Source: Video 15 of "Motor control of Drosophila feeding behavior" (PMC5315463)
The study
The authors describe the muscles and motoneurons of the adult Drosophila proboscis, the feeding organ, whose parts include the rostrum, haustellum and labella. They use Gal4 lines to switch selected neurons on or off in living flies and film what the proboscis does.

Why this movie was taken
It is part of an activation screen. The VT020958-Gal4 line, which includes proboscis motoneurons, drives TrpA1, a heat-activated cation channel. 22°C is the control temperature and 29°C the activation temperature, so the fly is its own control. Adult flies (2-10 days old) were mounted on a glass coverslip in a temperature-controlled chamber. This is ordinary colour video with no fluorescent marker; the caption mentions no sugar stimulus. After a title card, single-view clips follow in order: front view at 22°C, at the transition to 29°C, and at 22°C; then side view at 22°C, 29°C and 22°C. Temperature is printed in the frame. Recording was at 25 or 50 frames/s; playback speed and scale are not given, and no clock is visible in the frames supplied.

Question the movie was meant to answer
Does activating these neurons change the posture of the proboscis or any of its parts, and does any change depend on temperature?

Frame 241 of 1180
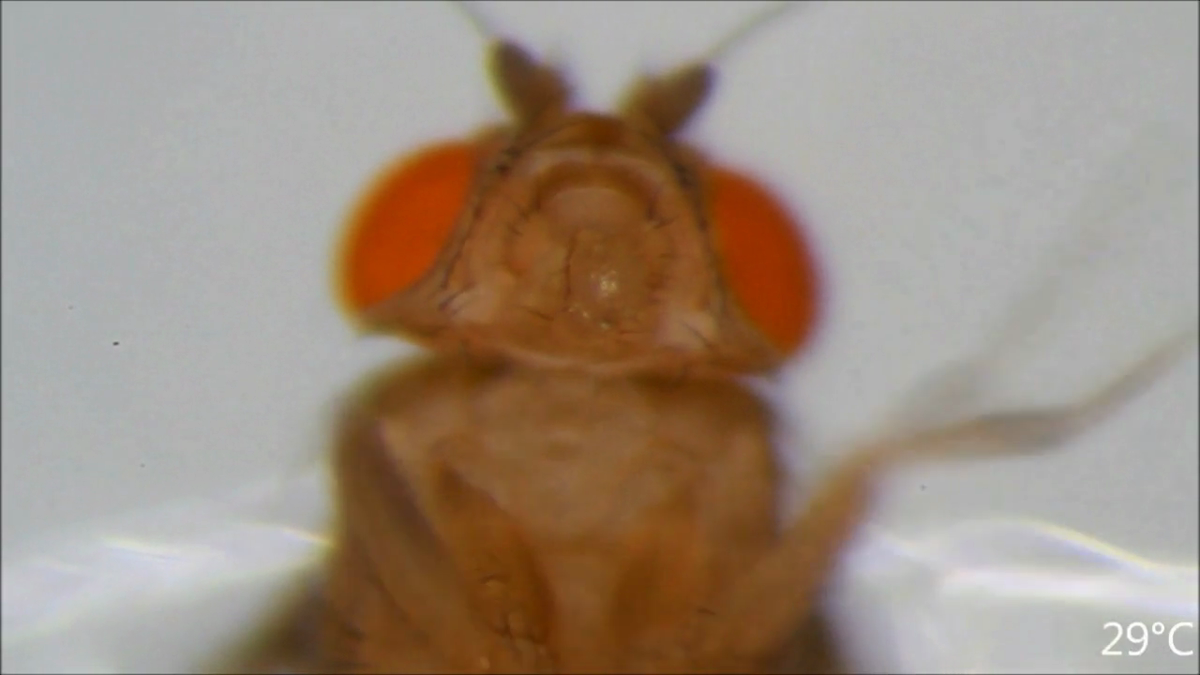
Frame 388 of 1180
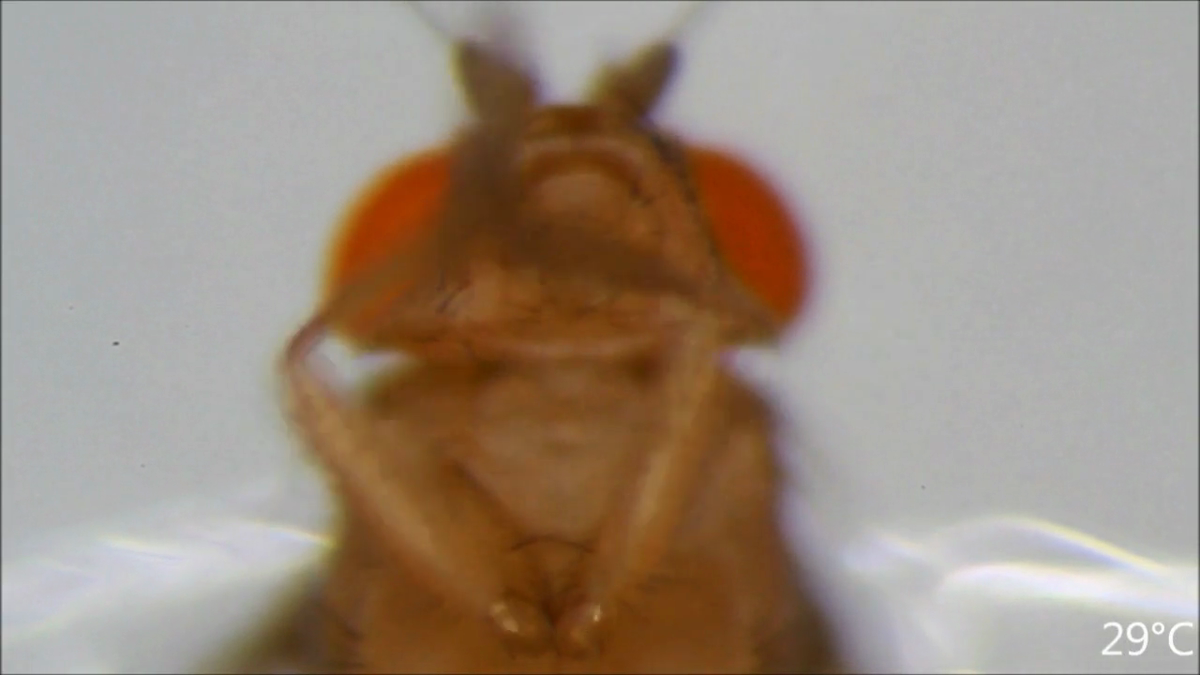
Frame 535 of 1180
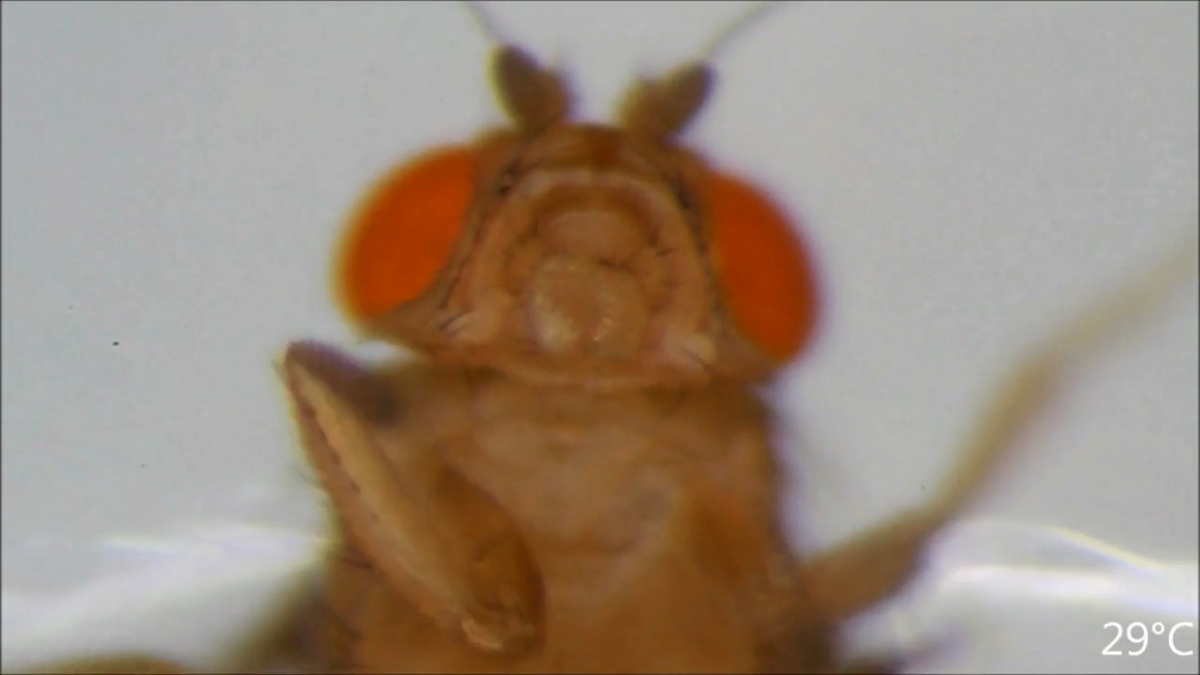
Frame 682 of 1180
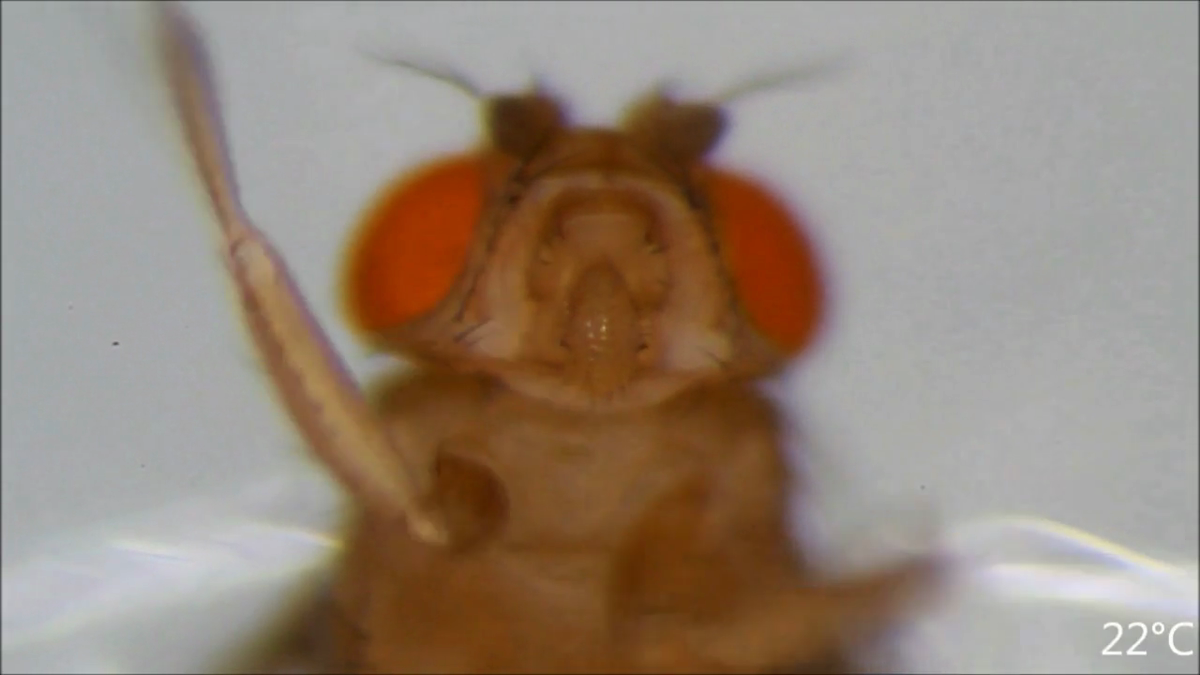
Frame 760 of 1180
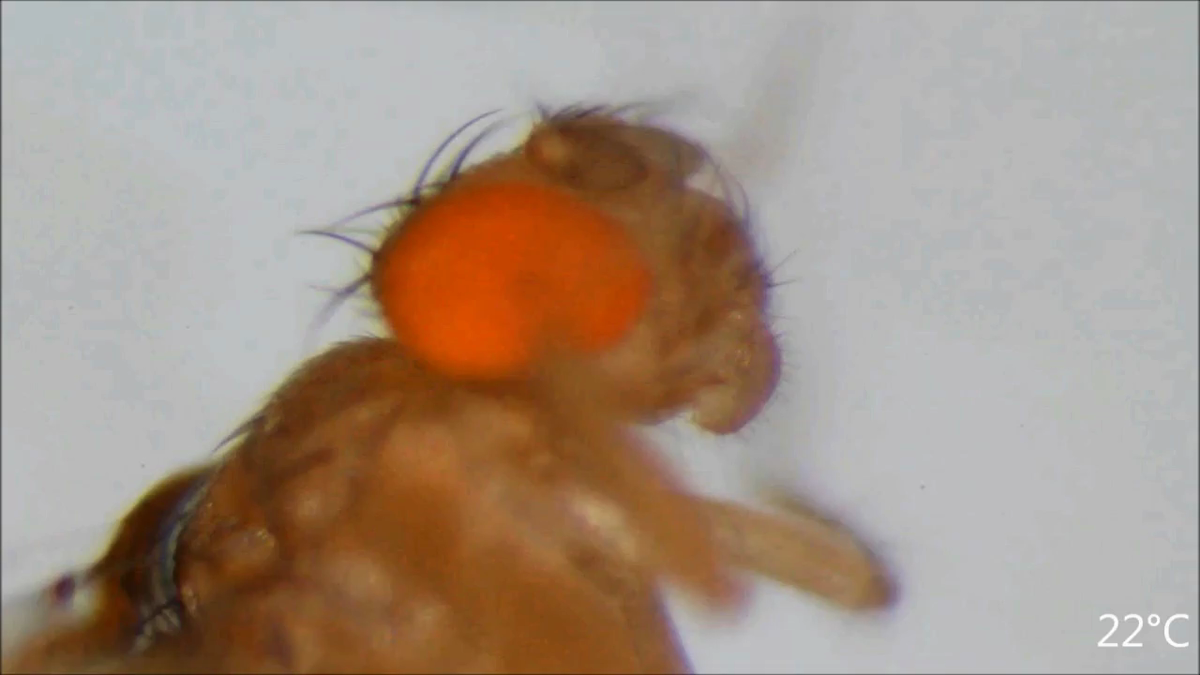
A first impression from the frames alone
The antennae stand erect at 29°C and drop on cooling, together with the labellar response. Seen: in front view the antennae lie low with the aristae pointing sideways at 22°C (94-202). They stand up on both sides at 29°C (236-437, 535-639) and are down again at 22°C (673-740). In side view they are raised at 29°C (880-1042), with a pale area exposed below their base. They sit lower from 1076, although head pitch is still close to its 29°C value. Established: antennae have their own muscles, separate from those of the proboscis. Inference: the line may include antennal motoneurons or neurons upstream of them. Alternatively, one premotor population could couple antennal and labellar posture. Heat itself or a reaction to the forced labellar posture is not excluded. The background mentions only the proboscis.

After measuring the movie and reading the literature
Switching on mouthpart neurons also raises the antennae
In one movie of a fly line made to drive mouthpart motor neurons, both antennae stood up during most of the warm, neurons-on clips and were down again after cooling; a second of the five driver lines filmed this way did something similar, but why the antennae rise was not tested.

What is missing comes first: no driver-only or effector-only fly, no light activation of this line and no view of its axons near the antenna is available. The posture change is seen; its cause is untested.

A fly moves its antennae with muscles in the first antennal segment, separate from those of the proboscis. In this one movie VT020958 neurons were heated to see what the proboscis does, and the antennae move too. In front view the antennal silhouette stands 0.19/0.17 head widths above the eyes at 22°C, 0.27/0.24 at 29°C and 0.19/0.18 after cooling. In side view it goes from 0.25 to 0.43 and back to 0.28 eye lengths. Head tilt changes between the first two side clips, but tilt-matched frames still separate, 0.415 against 0.270, and three matched front-view bins agree. Close-ups show the antenna swung off the head with a pale area exposed under its base, and lower at nearly the same head attitude after cooling. Every change coincides with a clip cut, so there is no latency. The posture is interrupted during head turning and grooming around frames 451-505, then returns.

Does it repeat? Clearly in 2 of 5 driver lines, one movie each. GMR18B07 gives 0.405 against 0.261, with nine matched control frames. GMR81B12 is flat (0.351 against 0.333). GMR26A01 is if anything lower and GMR58H01 unclear, with only four and three matched control frames. Against line specificity, the 58H01 front view shows a partial lift that largely persists on cooling, and a heated shi-ts fly is slightly higher at 29°C, 0.342 against 0.303, with broad overlap. General heat is therefore unlikely but not ruled out for this genotype.

Both lifting lines spread the labella and contain MN8, but 58H01 shares those features and does not clearly follow, so they are not a sufficient account. The leading reading, at about 55%, is that VT020958 includes antennal motor neurons or cells upstream of them; the brain panel shows several lateral SEZ cell bodies, and the head panel omits the antennal muscles. A reaction to the forced mouthparts, or pressure on the antennal base, remains open.

The authors' figure shows the raised antennae without marking them, and only proboscis phenotypes are scored. I found no report of it in the passages read, but the paper on active antennal movement closest to the topic could not be opened. This is a real, apparently undescribed side effect in a published line, worth knowing for anyone using it as a labellar tool.

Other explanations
1. Reaction of the fly to forced mouthpart posture, about 25%. For: both lifting lines spread the labella; posture is interrupted by grooming and returns. Against: 58H01 spreads labella with only a partial, persistent lift; 26A01 forces the haustellum out with no rise (4 matched control frames). Not excluded.
2. Mechanical or fluid-pressure effect pushing the antennal base out, about 10%. For: pale area exposed at the base; 18B07 also lifts the rostrum. Against: 26A01, reported to act through muscle 2-1, which VT020958 also innervates, shows no rise. Not excluded.
3. Heat itself, or heat in some backgrounds, about 8%. For: all changes coincide with temperature; shi-ts heat movie 0.342 vs 0.303; 58H01 front view partly lifted at 29°C. Against: 81B12 flat at the same temperatures with 58 and 39 matched frames; 58H01 and 26A01 side views point the same way but with 3 and 4 matched control frames. No genetic control of this line was scored.
4. Head pitch, roll or editing, about 2%. Pitch differs between the first side clips, but matched frames still separate. Cuts hide timing but cannot make the posture.

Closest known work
Nearest opened: PMC5315463 (source; passages and figures) - same experiment, labellar phenotype only. New: the antennal rise, visible in its figure but not described in the passages read.
PMC12669834, blocking antennal joints (opened, passages): same joint and muscles, cites active antennal movements; no feeding line and no driver activation found.
PMC8445619, SEZ split-GAL4 collection (opened, passages): names antennal motor neurons as SEZ output; no activation-driven raising found.
PMC7316511, every proboscis motor neuron (opened, keyword passages): antenna hits concern anatomy and dissection; no VT020958 hit.
PMC4599031, antennal grooming command circuit (not opened, abstract): leg grooming, not antennal posture.
Suver et al. 2023 (Curr Biol, active antennal movements): likely the closest, could not be opened, so that antennal motor activation moves antennae may already be shown there.

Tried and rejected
First silhouette script produced no output. The second used an eye-colour threshold that failed in the last front clip; replaced by a colour-ratio threshold. Automatic temperature reading failed for the main side clips and the 58H01 front clips: the first were assigned by frame number from the visible label, the second judged by eye only. Raw height without pitch correction was rejected: it gives a false rise after cooling in 81B12 (0.44), and raw heights that are higher at 22°C than 29°C in 26A01 (0.33 and 0.41 vs 0.26) and 58H01 (0.37 before vs 0.29) because the head tilts. The idea that all labella-spreading lines raise the antennae was rejected (58H01). Literature searches mostly returned sensory work.

